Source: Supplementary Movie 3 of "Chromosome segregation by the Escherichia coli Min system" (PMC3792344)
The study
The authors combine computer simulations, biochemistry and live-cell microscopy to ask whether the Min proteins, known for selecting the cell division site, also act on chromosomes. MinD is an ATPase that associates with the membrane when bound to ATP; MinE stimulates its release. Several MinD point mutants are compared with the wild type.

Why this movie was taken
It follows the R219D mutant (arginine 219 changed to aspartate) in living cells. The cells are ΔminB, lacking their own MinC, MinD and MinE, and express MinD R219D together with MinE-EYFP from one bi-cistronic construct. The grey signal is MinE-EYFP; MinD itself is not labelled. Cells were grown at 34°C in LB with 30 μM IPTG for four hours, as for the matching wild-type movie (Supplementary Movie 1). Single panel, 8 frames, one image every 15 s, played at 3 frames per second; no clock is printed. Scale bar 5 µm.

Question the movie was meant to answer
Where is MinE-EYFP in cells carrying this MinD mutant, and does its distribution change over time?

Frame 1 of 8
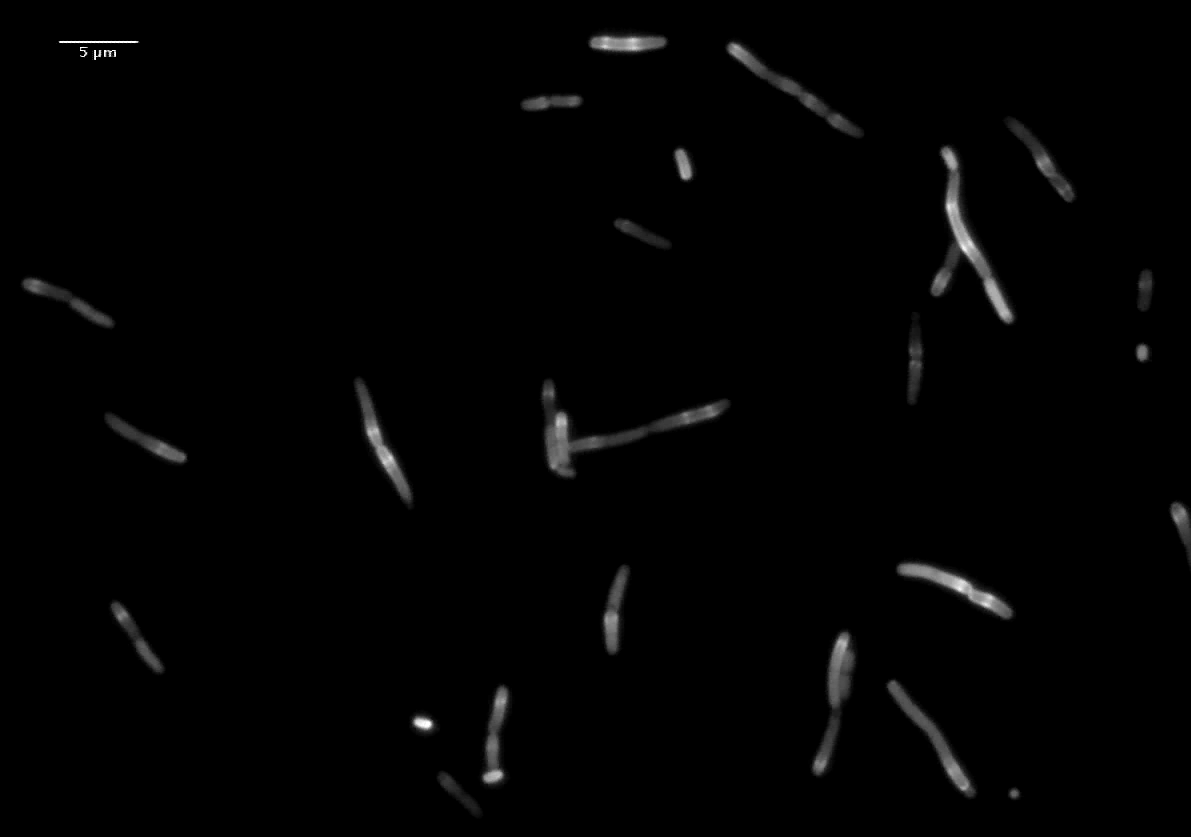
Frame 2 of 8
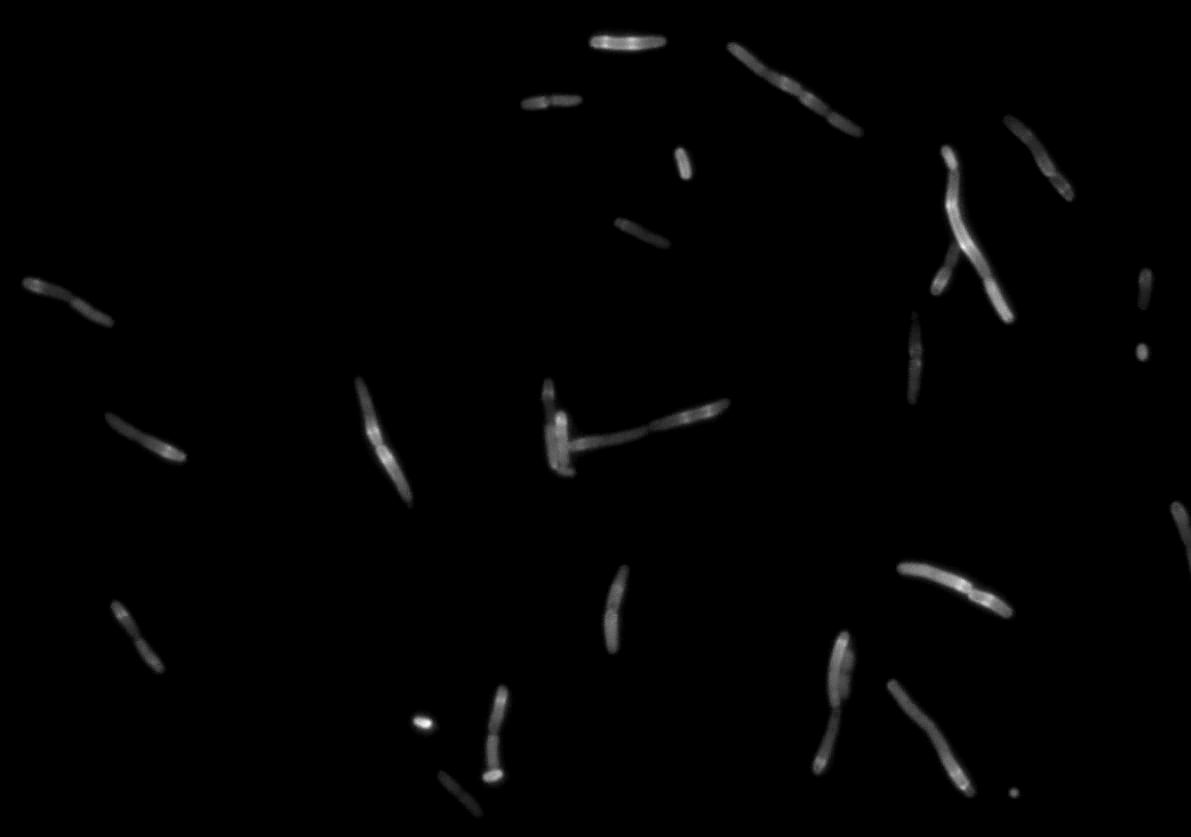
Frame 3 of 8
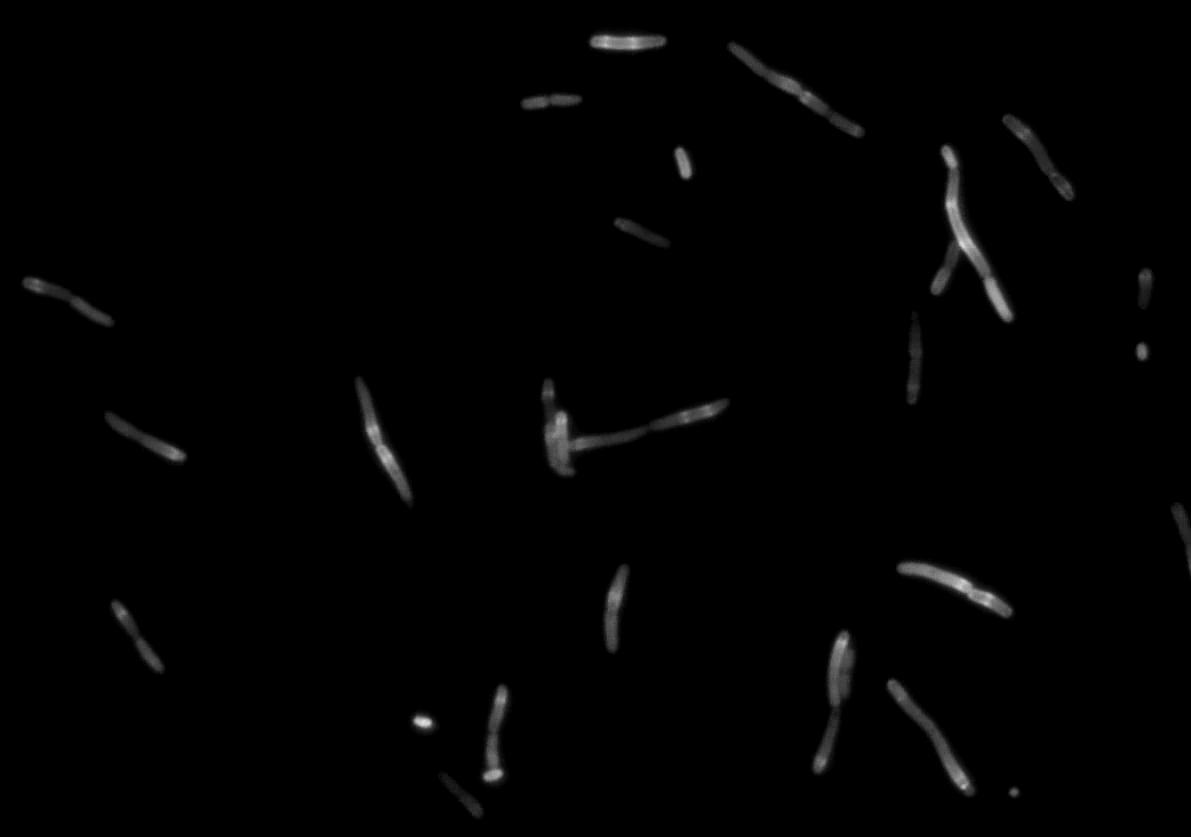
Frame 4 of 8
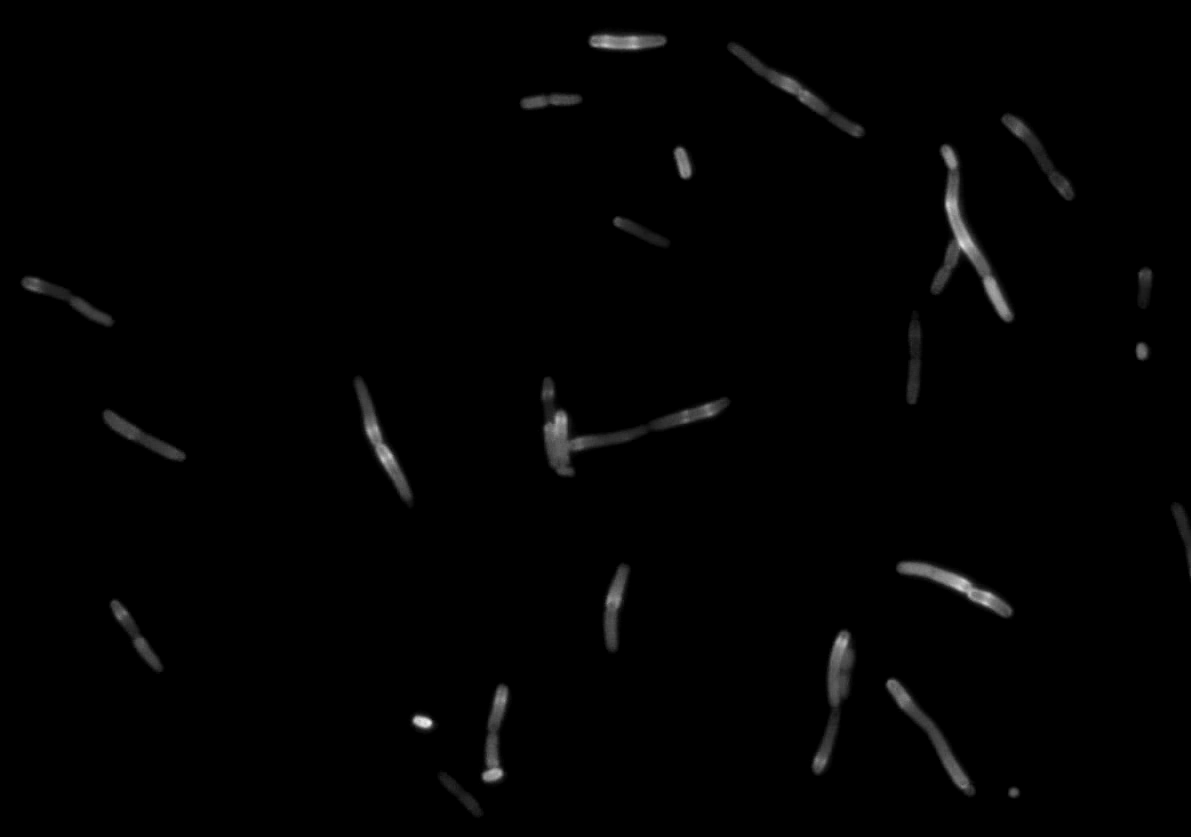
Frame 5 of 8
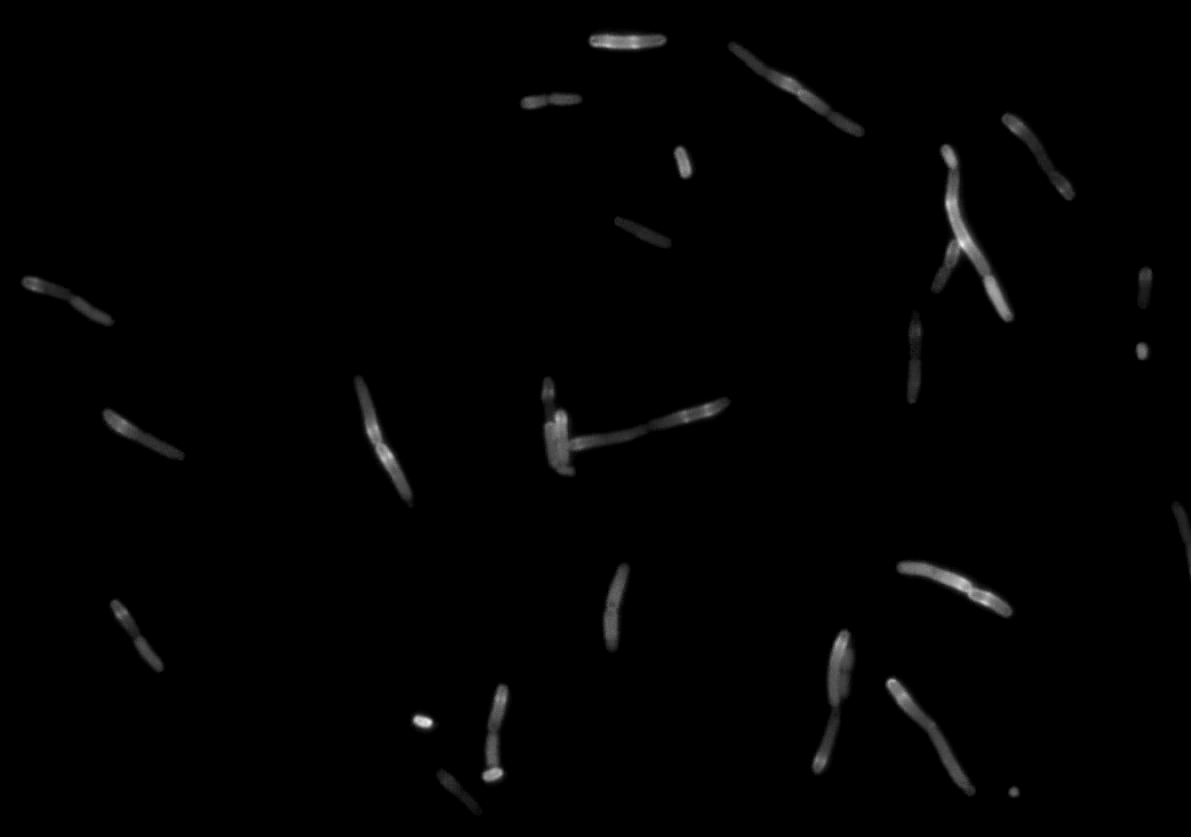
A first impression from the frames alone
Two halves of one constricted cell behave differently: the brighter half holds two fixed MinE bands while the dimmer half moves its band end to end. Seen: the brighter half keeps the same pair of MinE-EYFP bands in all eight frames. The dimmer half keeps a band at its far end until about frame 5, loses it in frames 6-7, and forms one beside the constriction in frames 7-8. Inference: the halves share a genotype and recent expression history, so this is close to an internal control. It suggests that local MinD/MinE amount, ratio or compartment geometry sets whether the system moves or stands still, and that the constriction is effectively closed to Min exchange. Unequal partitioning at division could therefore push sisters into different dynamic regimes. Alternative: the two halves are already separate, abutting cells, or the static half cycles too slowly to show in 105 s.

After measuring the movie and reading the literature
Joined cell halves: one Min pattern moves
In a nearly divided bacterium, a cell-division protein stayed in two fixed bands in one half for 105 seconds while its band moved once from end to end in the equally long other half, a mismatch clear in 2 of 8 constricted pairs measured.

Min proteins normally travel between the poles of E. coli. The first reader noted one constricted cell in which one half holds two fixed MinE-EYFP bands while the other half's band moves.

What cannot be tested comes first. There is no membrane dye, no bleaching experiment, no MinD label and only 105 s of recording. Septum closure, the cause of the difference, and whether the fixed half ever moves all stay open.

The observation itself holds. The brighter half keeps peaks at the same two positions in 8 of 8 frames, and its profile correlates at 0.97 or better with frame 1. In the dimmer half the band starts somewhat inside the far end, settles nearer it in frames 2-5, is gone in frame 6, and reappears near the constriction in frames 7-8. This is one transfer, not a demonstrated oscillation.

No net exchange of label is detected. Corrected for bleaching, the dim half's total stays within 2% while its label moves end to end, and signal beside the constriction doubles on the dim side only. Against this, the bright half gains 9% relative to the field, and balanced exchange would go unseen.

The mismatch is clear in 2 of 8 constricted pairs measured and borderline in one more; two pairs move in both halves and three in neither. Since about half of all compartments move, independent halves would give about four mixed pairs. Mixed pairs are therefore no surprise, and nothing here shows that division creates them. The single wild-type pair is also mixed, but its moving signal is a polar patch that may be an aggregate.

Why the halves differ is unknown. Length is not the reason in the linked cell (about 4.7 and 4.9 µm) but might be in the second pair. Brighter compartments move less in the mutant movie (Spearman -0.51, exploratory). The trend is not significant in wild type, and its pair is reversed. The MinD/MinE ratio is untested.

The source paper says the mutant supports oscillation and that at this induction most wild-type cells have aberrant MinE-EYFP. The nearest paper opened, from the same group, reports immobile clusters or irregular oscillations in 90% of cells at high MinE-EYFP expression. What is left as new is the paired view within one constricted cell. The 2011 partitioning study by two of the authors could not be opened and may contain it.

Overall, this is a real and tidy example within a known mixture of fixed and moving patterns, confounded by overexpression and the tag.

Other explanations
1. Fully separated sisters (about 40%) or unrelated abutting cells (about 5%). For: signal dips to 25 at the constriction against flanks of 43-47. Against unrelated: collinear outline by eye, equal lengths. Separated sisters are compatible with the main reading. No membrane image, no division seen.
2. Fixed half is slow or long-dwelling (about 25%, compatible). For: only 105 s; the dim half itself holds a band through f2-5, about 45 s. Against: bright-half correlation never below 0.97.
3. MinE-EYFP clustering fixes one half (about 25%, compatible, as cause). For: PMC7276532 reports immobile clusters or irregular oscillations in 90% of cells at high expression. Against: paired spots on both cell edges look like bands across the cell (by eye).
4. Drift, focus, bleaching or light from the neighbouring cluster (under 3%). The cluster affects only the far end; the new band forms at the other end.
5. One continuous cell with a shared standing pattern (about 10%). For: balanced exchange is untested. Against: the dim half redistributes with no response across the constriction.

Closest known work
NEAREST OPENED: PMC7276532 (passages): same group, MinE-EYFP with wild-type MinD and MinC; at high induction 90% of cells show immobile clusters or irregular oscillations, at low induction 95% oscillate. Left as new: only the pairing of one fixed and one moving half in a constricted cell (2 of 8 pairs), in cells with R219D.
PMC4446092 (passages): model of Min during constriction; can end in a stationary second-order mode; near-equal partition; stability more sensitive to MinE/MinD ratio than amount. Differs: symmetric outcome.
PMC3854456 (passages): stationary patterns and stochastic switching in short cells when Min is overexpressed. Relevant to the short part of cell 4, not to 5 µm halves.
PMC12263437 (passages): in vivo MinD-MinE phase diagram; no sister comparison in passages returned.
NOT OPENED: PMC3049411 (Di Ventura and Sourjik 2011, unavailable), source of the wild-type construct and the likeliest prior report; PMC1484588 (abstract opening only).

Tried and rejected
Drift, saturation and bleaching as cause: rejected. Length as cause in the linked cell: rejected; no length trend over 24 compartments (Spearman 0.05). MinE brightness as sufficient cause: trend in the main movie (p=0.011), none significant in wild type (p=0.31), pairs disagree. Cut-off 0.12 was chosen after seeing values; brightness test with it p=0.06 (main), 0.43 (wild type). Constrictions in other cells were placed by eye. Objects 5, 8, 15 and 21 of the main movie and 1, 2, 8 and 15 of wild type were left out by judgement, and the clustered part of object 13, so pair counts are not exhaustive. EYFP-MinC movies opened, not measured.

